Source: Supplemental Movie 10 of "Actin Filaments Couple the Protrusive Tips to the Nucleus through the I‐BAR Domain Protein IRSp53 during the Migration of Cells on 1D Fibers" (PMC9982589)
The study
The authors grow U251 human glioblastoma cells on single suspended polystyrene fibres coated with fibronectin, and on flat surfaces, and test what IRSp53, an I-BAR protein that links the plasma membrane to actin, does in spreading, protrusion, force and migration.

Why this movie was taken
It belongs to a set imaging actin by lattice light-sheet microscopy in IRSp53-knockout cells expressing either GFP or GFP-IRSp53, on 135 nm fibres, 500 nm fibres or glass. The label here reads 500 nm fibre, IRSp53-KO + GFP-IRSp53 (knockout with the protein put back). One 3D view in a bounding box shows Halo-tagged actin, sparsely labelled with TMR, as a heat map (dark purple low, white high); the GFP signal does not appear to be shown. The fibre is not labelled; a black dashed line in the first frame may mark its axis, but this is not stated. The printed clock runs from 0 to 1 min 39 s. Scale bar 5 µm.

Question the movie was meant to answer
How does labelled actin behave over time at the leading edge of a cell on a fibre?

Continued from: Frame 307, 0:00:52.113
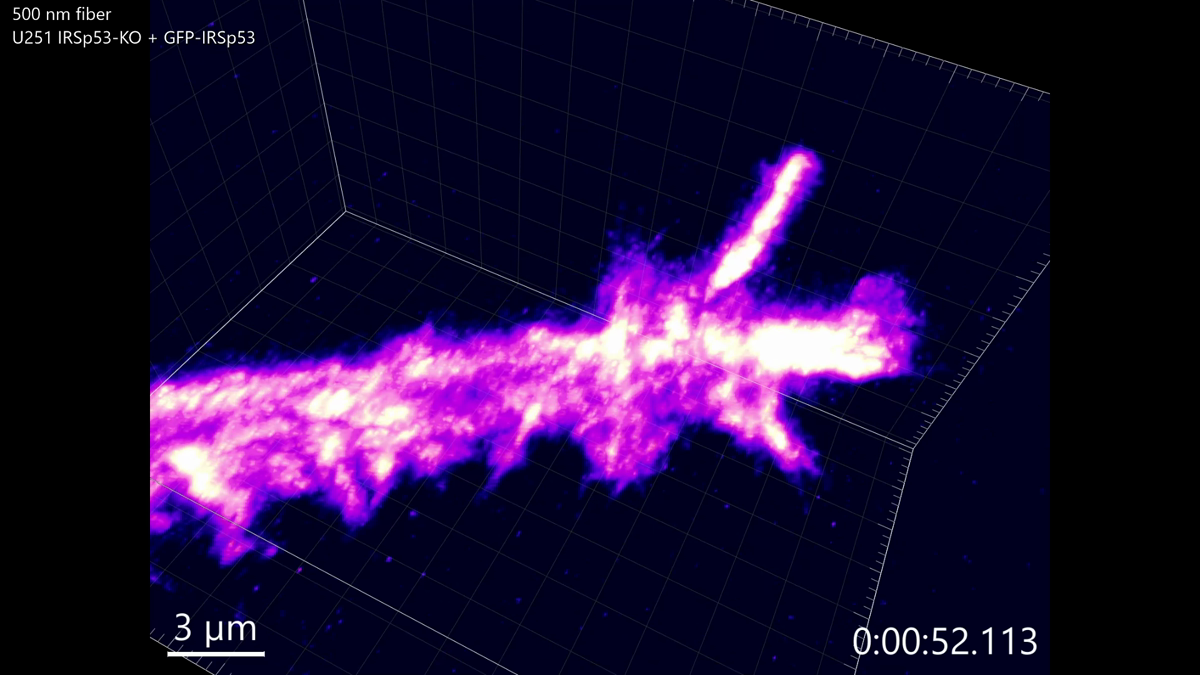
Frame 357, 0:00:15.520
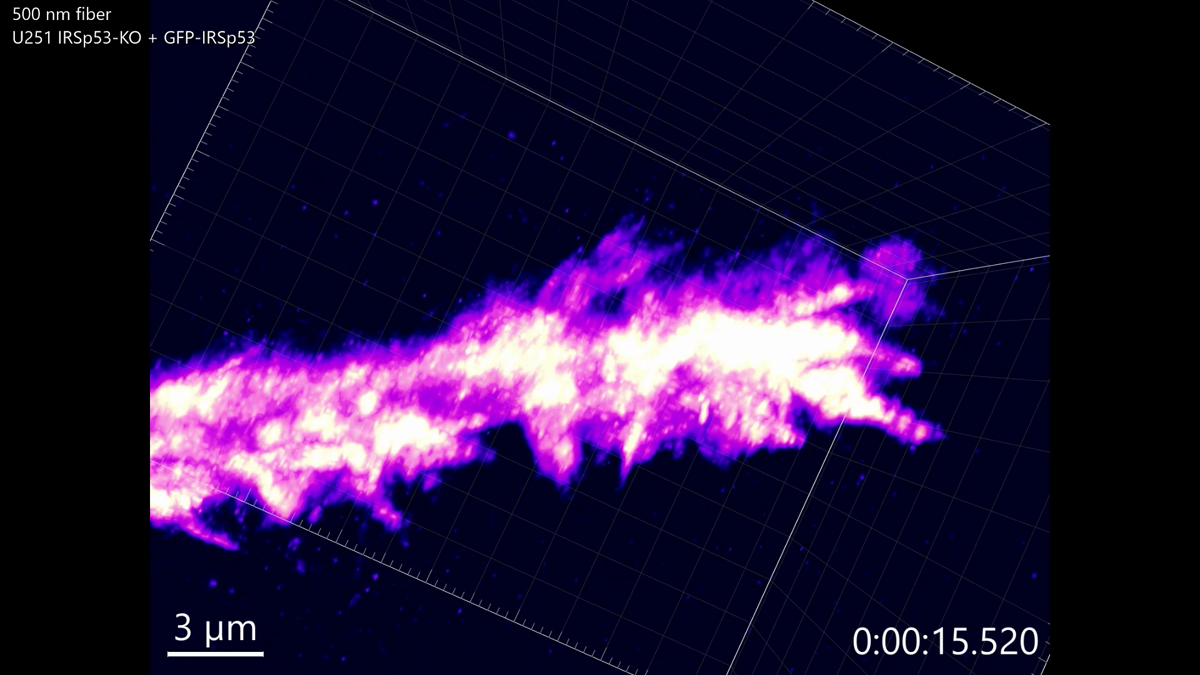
Still reading in true order (15 to 52 s, with the replay running backward), the cell consolidates a loose side protrusion into the rod that later swings. At 15 s no stalk stands out in profile; at 23 s it is a thin, dim strand rising from a dense root, and by 30 s it splits into two prongs. Upright and V-shaped at 41–45 s, it narrows into one actin-rich rod by 52 s. Ruffles of cells on suspended fibres are known to split into dense lateral twines, presumably by folding and buckling (PMC7374753), which this sequence resembles. Strands zippering together through crosslinkers such as fascin would also explain the simultaneous narrowing and brightening, and a sheet turning edge-on could contribute. The view turns nearly 40° and ends looking partly down on the protrusion, so its changing lean is mostly perspective; the steadier side view of the same seconds shows it simply rising to upright by 40 s.

At the front, paired fingers present at 15 s shorten or bend, and by 33 s a gap separates the oblique bundle from the axial wedge; tilt exaggerates this split.

A dim round lobe persists beside the leading tip; it may be a bleb or a thin ruffle.

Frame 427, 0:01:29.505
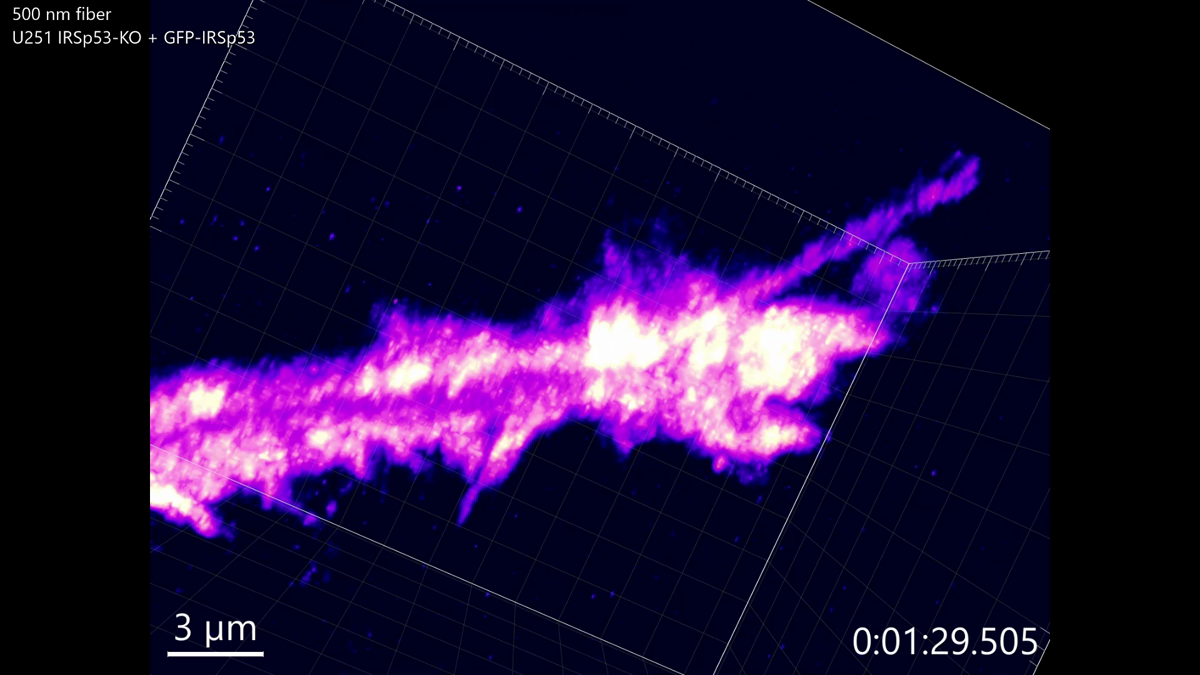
The cell carries its side protrusion from one side to the other over its own back, now seen from a second angle. The replay runs back to about 6 s, then forward again with the view turning less than 10°. This view looks almost straight down the protrusion while it stands upright, so until about 52 s it lies end-on over the cell. The fan of prongs at 8–14 s and the short strand at 36–52 s are separate spikes on the lobe's side of its root.

By 59 s a bright rod projects from the side away from the lobe, and at 67 s it is about 8–9 µm long, supporting the end-on reading of the round spot. By 74 s it has left that side and a dim fragment shows beyond the lobe; by 89 s the whole shaft points obliquely forward there. This is a sweep of roughly half a turn, over the surface on which the protrusion first stood, rather than a full circle, and nothing here reports its drive.

The rod dims and thins in this view too, making real filament loss likelier than a sheet turning edge-on. The front finger extends until about 74–78 s and has been withdrawn by 89 s, while the oblique bundle persists and weaker actin bridges it to the wedge.

The dim lobe stays nearly in place throughout, weakening my bleb or ruffle suggestion; it may be a stable, actin-poor leading margin.

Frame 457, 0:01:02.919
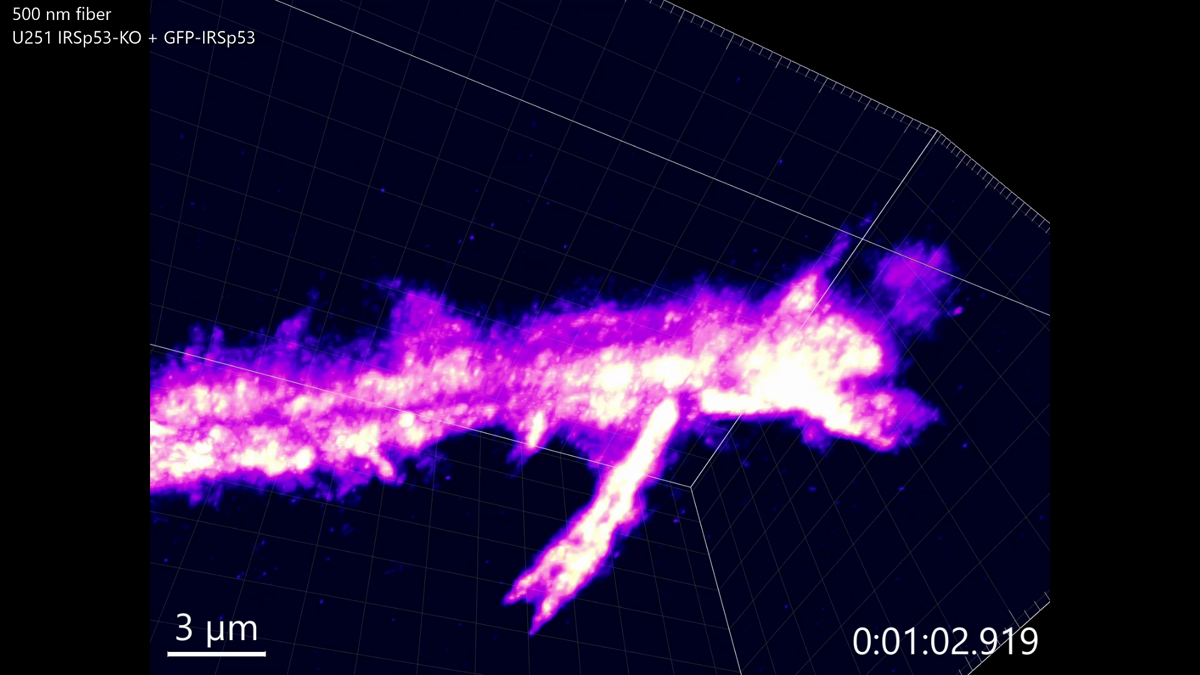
The cell swings its side protrusion as an intact rod, and much later stands the thinned remnant up again. The replay runs on to about 97 s, then back to 63 s; I describe true order. From 63 to 70 s the rod stays about 8 µm long while turning forward by roughly 60°; its tip covers 6–7 µm, which fits rotation at the root better than assembly. Its forked end closes to one point, probably strands zippering, and at 70 s an arched strand joins its shaft, suggesting it drags a web along. By 78 s it has left this flank.

The front finger's tip moves roughly 2 µm by 78 s, mostly sideways rather than forward, then is largely withdrawn by 86 s.

With the view nearly steady from 89 to 97 s, a web with thin spikes rises about 2 µm on the lobe's side, so the "sinking" I reported earlier may be partly web swinging round the cell rather than loss. The thinned protrusion's projected reach falls about 3 µm after 93 s chiefly because it swings upright, toward this viewpoint; side views of the same seconds show it rising, so little of this need be retraction.

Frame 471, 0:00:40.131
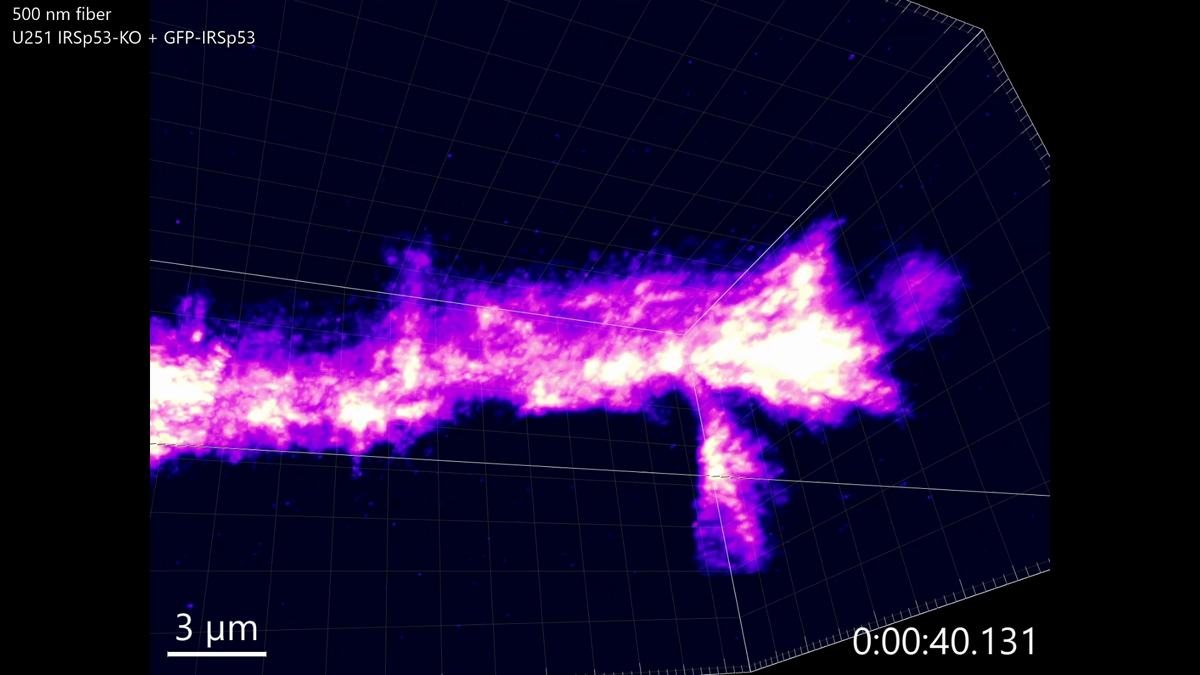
In true order (40 to 63 s, since the replay still runs backward), the cell compacts its side protrusion from a loose, actin-poor sheet into a dense rod and lowers it toward the side away from the dim lobe. At 40 s the protrusion is dim, about 2 µm wide and frayed along its forward edge. By 48 s a bright core runs through it at nearly the same width, which suggests actin joining or gathering into bundles and makes a simple edge-on turn less likely. By 55 s the weaker margins have narrowed around that core, probably as crosslinked strands zipper together. By 63 s the rod has dropped nearly 70° from upright; it leans only slightly rearward, which this oblique view exaggerates.

The root is a dim neck at 40–48 s but a bright shaft by 63 s, so the hinge may gain filaments as the rod swings, although the view also turns. The straight-cut end until about 55 s marks the edge of the imaged volume, so length cannot be compared.

At the front, a broad peak on the opposite flank narrows to a thin finger, again leaving a bundle, while the dim lobe stays put.

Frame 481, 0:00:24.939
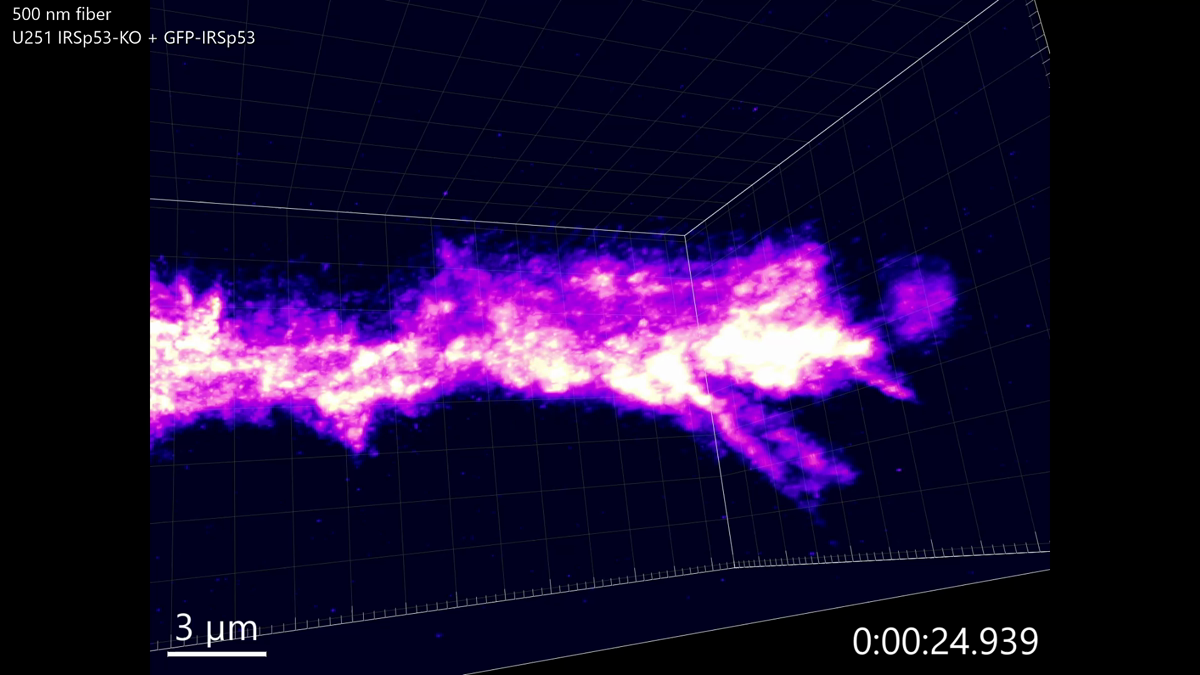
The cell first gathers its side protrusion and then appears to spread it again, in true order (25 to 40 s, since the replay still runs backward). At 25 s two dim strands, separated by a gap, lean forward from a dense root. By 32 s they read as one brighter, tapered strand, and by 40 s this stands nearly perpendicular as the frayed sheet described before. Compaction into the rod was therefore not a steady narrowing. The strands may zipper and then add a weaker network, or a flat, ribbed protrusion may twist about its own axis, showing its edge and then its face; the tilting view adds to this.

On the opposite flank, a blunt ridge sharpens into a peak reaching roughly 0.7 µm farther out. That is about 0.05 µm/s, a rate polymerisation could supply. At the front, a thin spike merges into a broader shoulder with little tip advance, suggesting actin fills in beside an existing finger. The dim lobe stays put.

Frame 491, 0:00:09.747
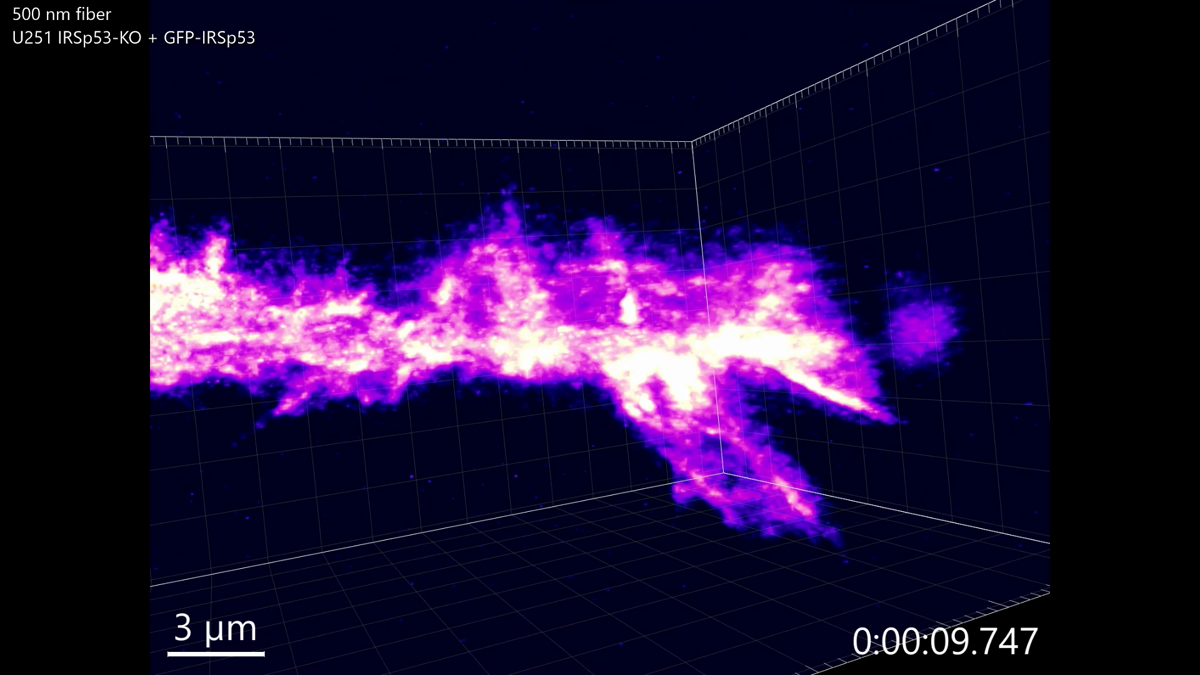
In true order (10 to 25 s, since the replay still runs backward), the cell repeatedly narrows and re-opens its side protrusion. At 10 s it is a webbed, ribbed sheet roughly 3 µm wide on a dense, looped root; by 17 s it is one bright strand with a frayed end, and by 25 s two dim strands. With the later narrowing and widening, this alternation favours a flat, ribbed protrusion twisting about its own axis over a single run of zippering. Edge-on stacking would brighten it, but the lower signal at 25 s also suggests some actin loss, and the view tilts.

The mid-cell filopodium loses its distal thread and shrinks into the edge by 17 s, while a blunt peak forms ahead of its root and then condenses, probably by local bundling. On the opposite flank, a peak appears to shift rearward about 2 µm, yet a nearby rib barely moves before fading, so edge remodelling or tilt is likelier than uniform flow. The front's bright straight bundle gives way to a thin spike with little tip advance.

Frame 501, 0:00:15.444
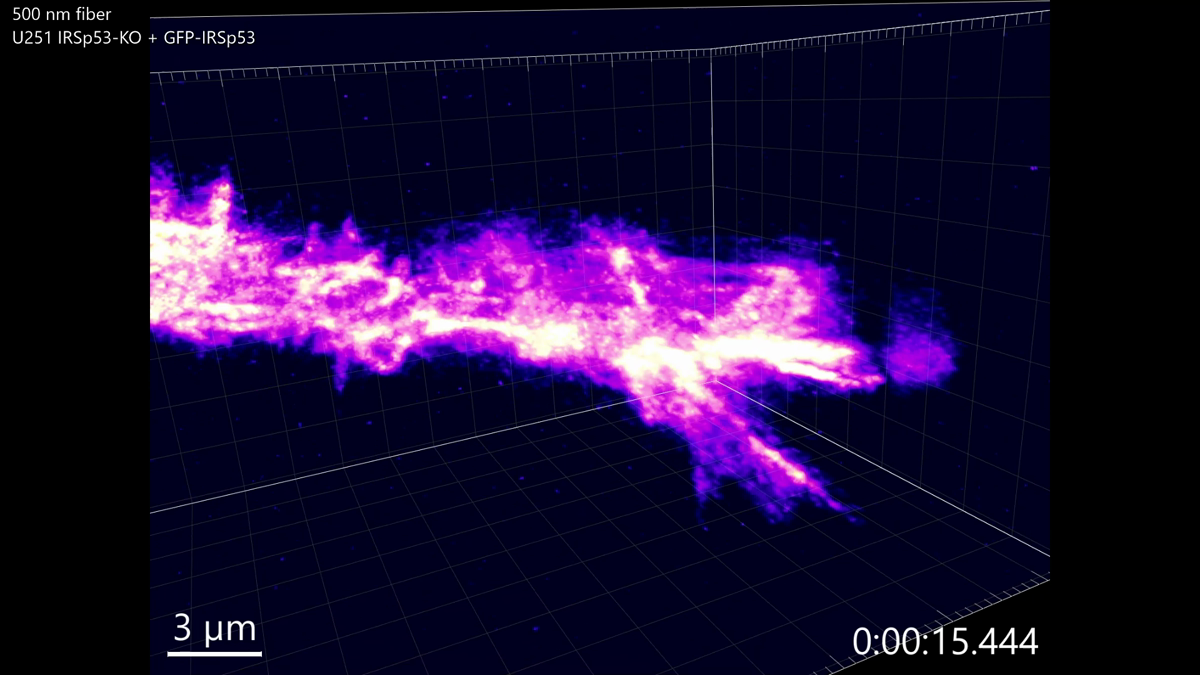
The cell fans out its side protrusion and then gathers actin into one of its ribs. In true order (8 to 15 s, as the replay runs back to about 8 s and then forward), a tapered sheet about 2 µm wide at 8 s shows two ribs around an actin-poor strip by 10 s. By 15 s its frayed end spans roughly 4–5 µm, with a bright rib along the forward edge and a dim web behind it. This probably reflects ribs splaying or the sheet turning its face, since the spread looks fast for polymerisation alone. The bright rib is likely the single strand seen at 17 s, implying that the web collapses or folds out of view. The gap at the root also closes, though the view tilts considerably.

At the front, the oblique bundle comes to lie beside the axial one, with no clear tip advance.

By 15 s the mid-cell filopodium is reduced to a short, more upright spike near its root, consistent with swinging and partial retraction.

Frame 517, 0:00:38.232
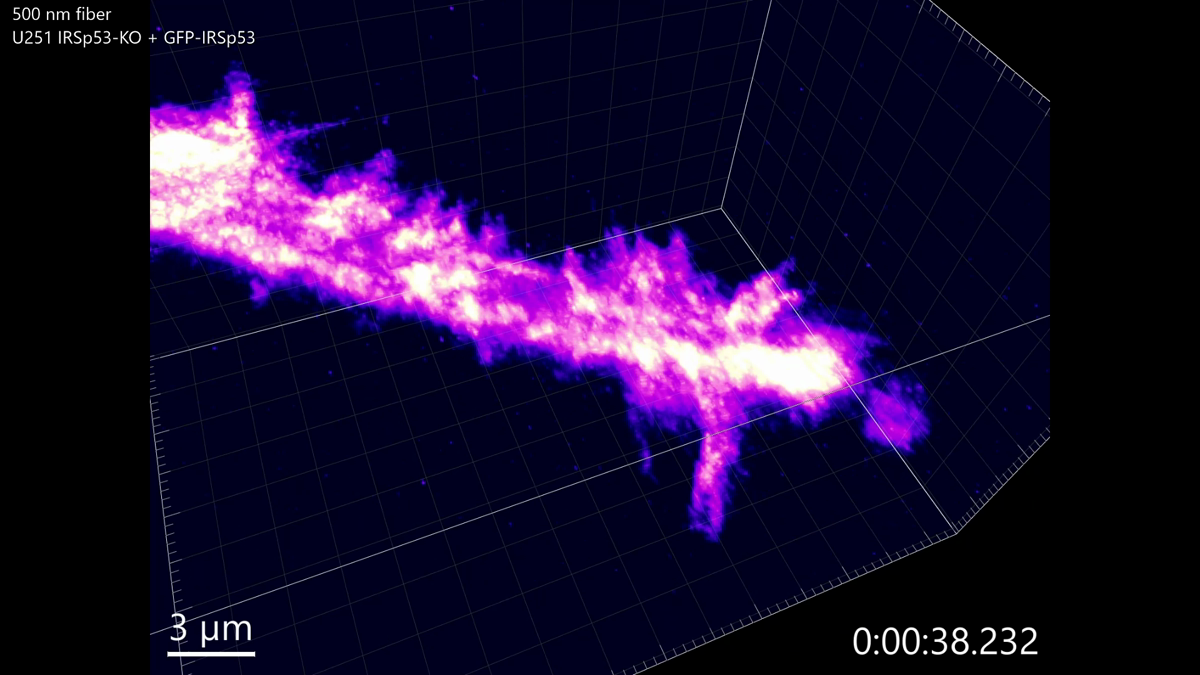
The cell collapses its fanned side protrusion into a compact stalk and swings it from leaning forward to nearly perpendicular, with the clock now running forward. Most narrowing occurs by 23 s, when the splayed web becomes a slim, two-stranded shaft. By 30 s the strands read as one, and at 38 s the shaft is about 1.3 µm wide and 5 µm long, without re-opening into a fan. Zippering by crosslinkers fits, but a flat ribbon turning edge-on remains possible as the view rotates. A web and fine thread remain behind the root, so part of the fan may have been left there.

At the front, the oblique bundle parts from the axial wedge, which becomes compact and bright without clear tip advance; local bundling and tilt probably both contribute.

Farther back, the rear spike outlasts the interval, and a thin filopodium ahead of it is visible from 23 s, perhaps exposed by rotation. Meanwhile the mid-cell actin ring breaks into patches, suggesting cortical remodelling.

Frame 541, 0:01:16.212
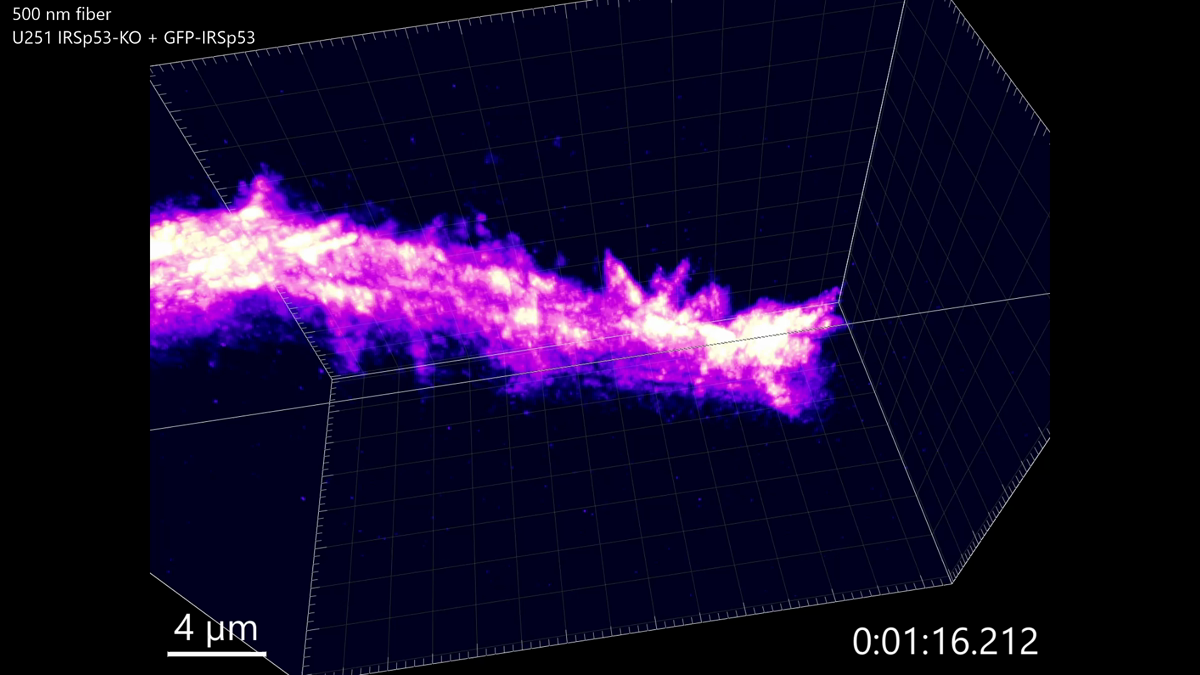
The cell swings its side protrusion down from upright as actin gathers along it, then lifts it across to the other side, now seen in forward time from 38 to 76 s. A dim stalk at 38 s appears as a short, bright strand crossing the cell at 46 s and a stub at 53 s, then emerges as a slender rod leaning rearward at 61 s and upright at 69 s. The view turns almost 90° in this interval, so much of the change from one profile to the other is viewing angle; the cell's own part by 61 s is a drop of about 60–70° toward the side away from the dim lobe. The rod is about 8 µm long at both 61 and 69 s, fitting a bundle pivoting at its root. Its absence in profile by 76 s is overlap rather than loss: it then lies forward on the lobe's side, against the front of the cell. Short spikes remain near its root.

At the front, curved strands separated by a gap at 61 s close into a blunt wedge by 69 s, then taper into a forward finger, suggesting bundling with little net advance. Farther back, the dense, spiked patch persists to about 61 s and then reads as axial streaks, probably largely through rotation.

